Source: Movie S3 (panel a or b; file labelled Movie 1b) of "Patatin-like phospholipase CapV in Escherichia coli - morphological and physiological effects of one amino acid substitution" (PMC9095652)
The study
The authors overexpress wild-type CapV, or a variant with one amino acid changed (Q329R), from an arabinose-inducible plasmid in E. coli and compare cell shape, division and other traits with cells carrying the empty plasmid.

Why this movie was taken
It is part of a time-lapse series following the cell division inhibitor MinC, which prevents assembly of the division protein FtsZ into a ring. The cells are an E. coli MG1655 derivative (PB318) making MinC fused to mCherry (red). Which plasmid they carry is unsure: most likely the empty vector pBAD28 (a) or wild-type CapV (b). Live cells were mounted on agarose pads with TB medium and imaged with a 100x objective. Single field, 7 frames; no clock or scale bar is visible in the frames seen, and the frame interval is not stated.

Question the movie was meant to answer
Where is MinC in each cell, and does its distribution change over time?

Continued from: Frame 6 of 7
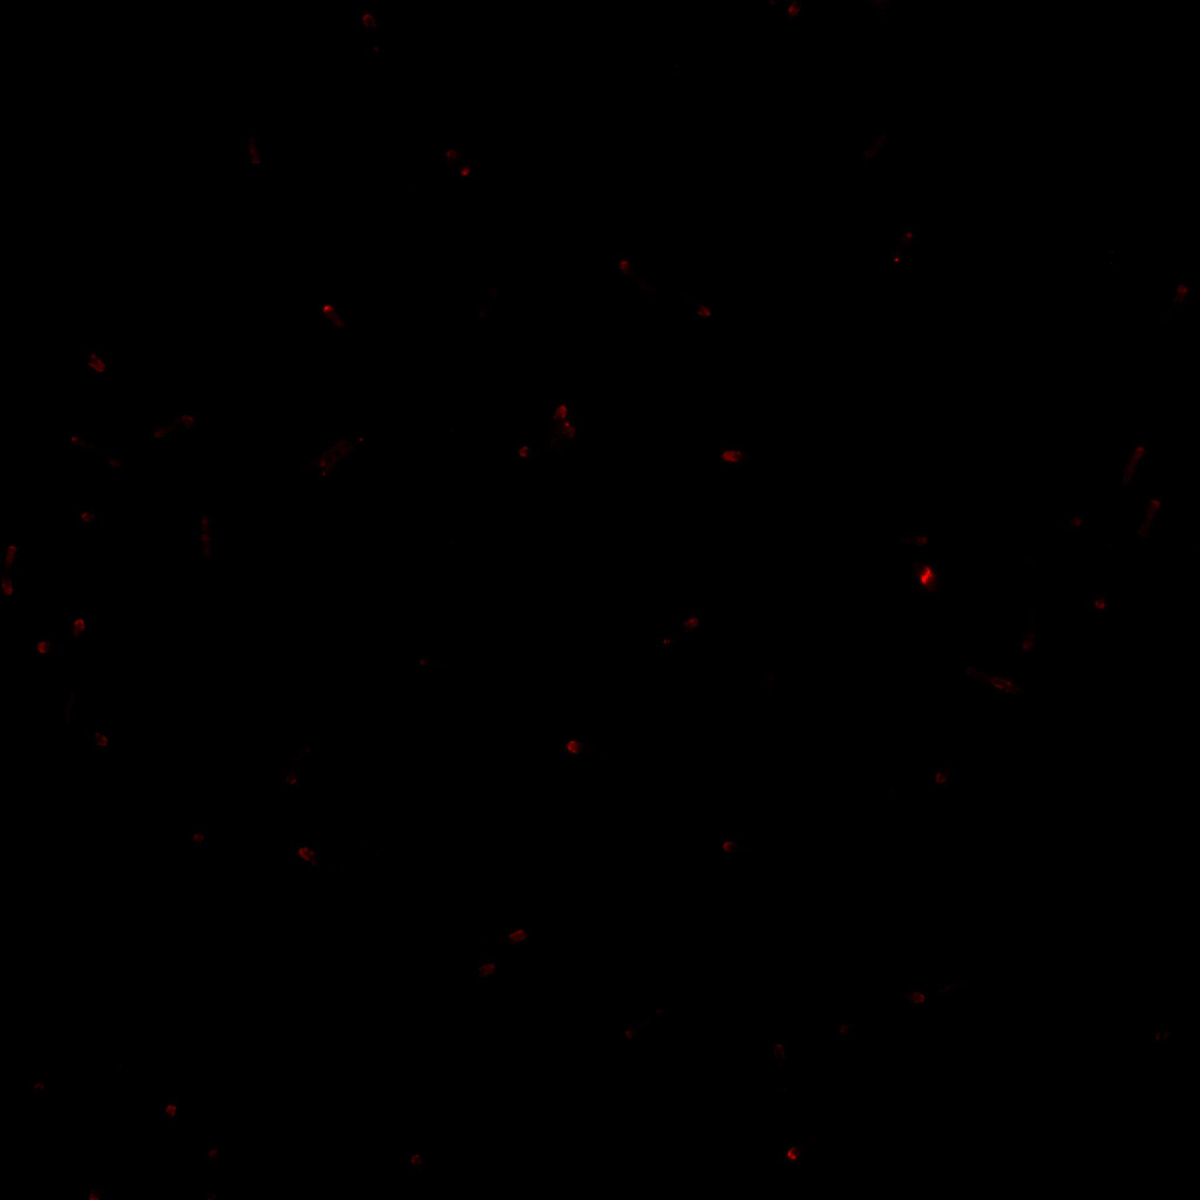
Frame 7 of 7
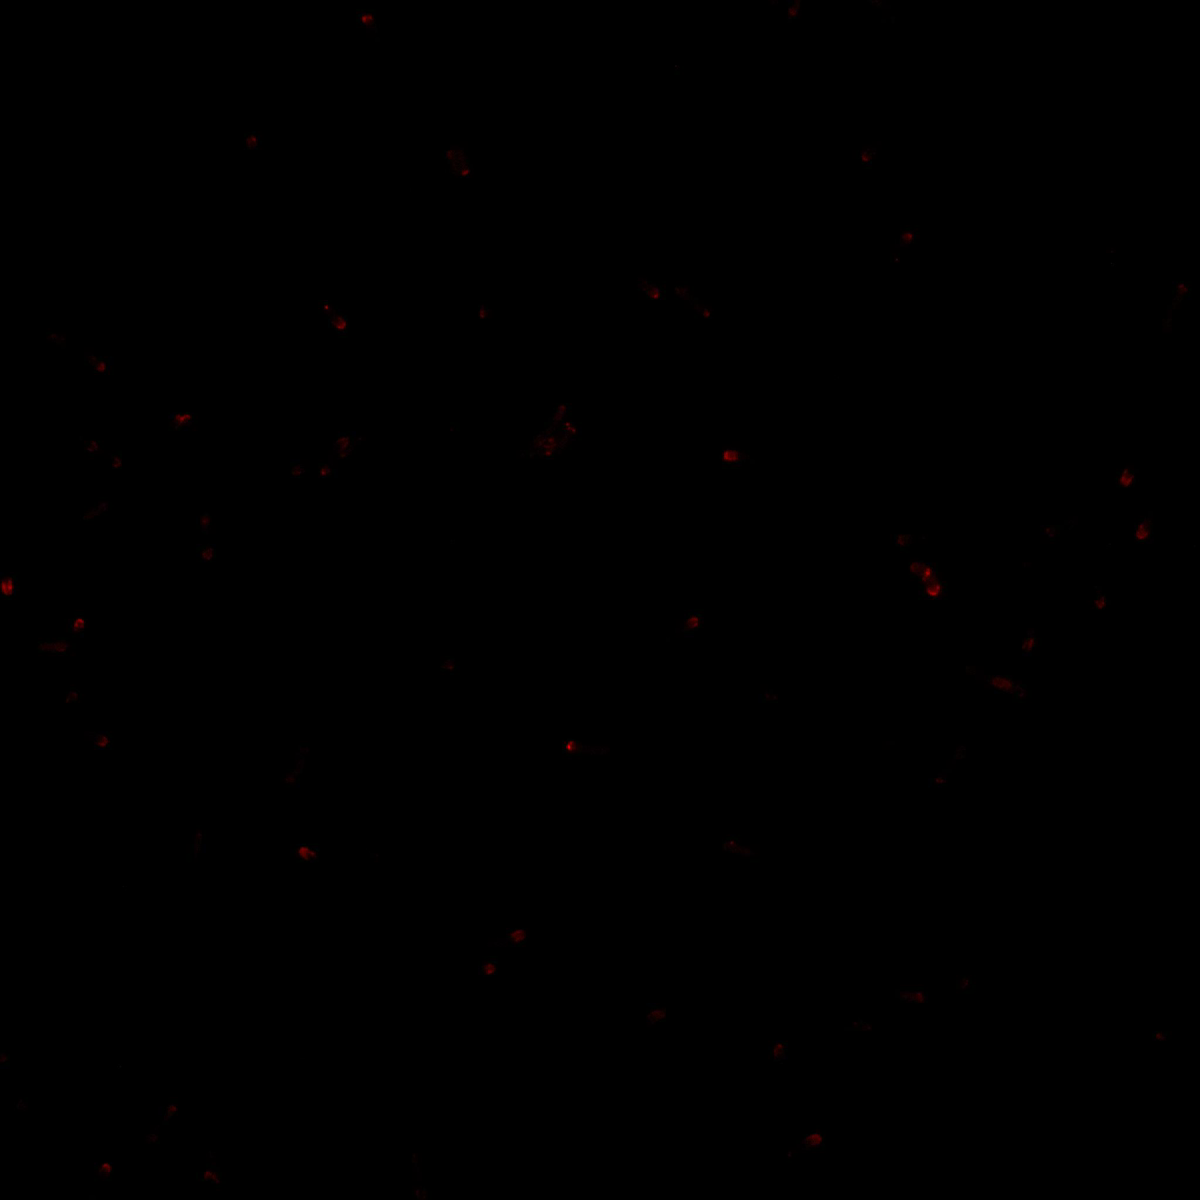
The Min system is still oscillating in the last frame, and much of the field now resembles frame 2, as the previous frame resembled frame 1. This second match supports a cycle near five frame intervals. Both elongated cells at the right edge, the bright cell near the bottom edge and a pair-mate above centre now hold MinC-mCherry at their other ends. The other pair-mate is still sharing signal between its poles, so the two have fallen out of step. The compact-capped cell below centre has entered release: its cap has shrunk to a bright spot with a faint trail toward the far pole.

The slanted cell has lost its old-pole remnant and holds one cap, at the pole it occupied in frames 1 and 2.

In the brightest two-lobed body, the lower lobe's MinC has returned to its outer pole while the upper lobe's is split between outer pole and junction. The upper lobe lags again, favouring separate oscillations.

Repeated switching shows that MinC is dynamic in many of these cells, but not whether CapV is present or alters the period.

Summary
The Min system keeps FtsZ rings away from the poles by moving MinC along with MinD. From other work, MinD-ATP binds the membrane and recruits MinC, and MinE triggers their release. Only MinC-mCherry is visible here, so the roles of MinD and MinE are inferred.

In frame 1 most cells hold MinC in a cap at one pole. By frames 2–3 many caps have changed ends. Frames 3–5 catch intermediates, in which the old cap shrinks to a polar spot while weak signal builds at the far end, and that end then fills. By frame 6 most cells have MinC back at its frame 1 pole, and frame 7 resembles frame 2. Neighbours are often at different phases.

The brightest two-lobed body moves MinC between outer poles and junction. It is only as long as an ordinary cell, so it may be two short oscillating compartments or one constricting cell with a doubled wave; the lag between lobes in frames 4 and 7 mildly favours the first. Total signal falls steadily to about a third, probably through bleaching. Times can be given only as frame numbers.

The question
MinC is mostly at one pole, or briefly shared between both while crossing, and its distribution clearly changes. Of 41 isolated cells, 40 moved most of their MinC from one half to the other at least once. Averaged over the seven frames, MinC is about four to five times scarcer at midcell than near the poles, the pattern that permits an FtsZ ring there. Frames 1, 3 and 6 show the movement best: the compact-capped cell below centre and the bright-capped cell right of centre both switch poles and return.

Dim, crowded or overlapping cells could not all be followed. The movie gives no period in seconds and does not show FtsZ. A companion seven-frame movie, labelled "Movie 1a" and probably the other of panels a and b, has a similar period in frames. CapV therefore has no obvious effect on MinC cycling if these are the vector and wild-type panels and share an interval, but neither is confirmed.

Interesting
1. Cells share a similar period, with a median near 5.1 frame intervals (middle half 4.8–5.6, 40 cells). Fairly sure: the tight spread and orderly release steps make a faster, aliased cycle unlikely. In other work on agarose at 30 °C the MinD period was about 46 s (PMC11613459), which would put frames roughly 9 s apart, a guess. A recorded interval would test it.

2. Some neighbouring cells oscillate as mirror images. The pair above centre has MinC at its neighbouring ends in frame 3 and far ends in frame 6, then falls out of step in frame 7. They could be sisters that inherited a common phase, or coincide by chance. Low confidence. Following divisions and measuring phase drift would distinguish these.

3. In the elongated cell at right, MinC shifts from one side of the middle (frames 1–2) to the other (frames 3–5) and back (frames 6–7), usually as a broad zone short of the tips. It could be one long cell with unusually broad Min zones, or two touching cells. Low confidence. A membrane dye would show any septum, and labelled FtsZ would show where division can occur.

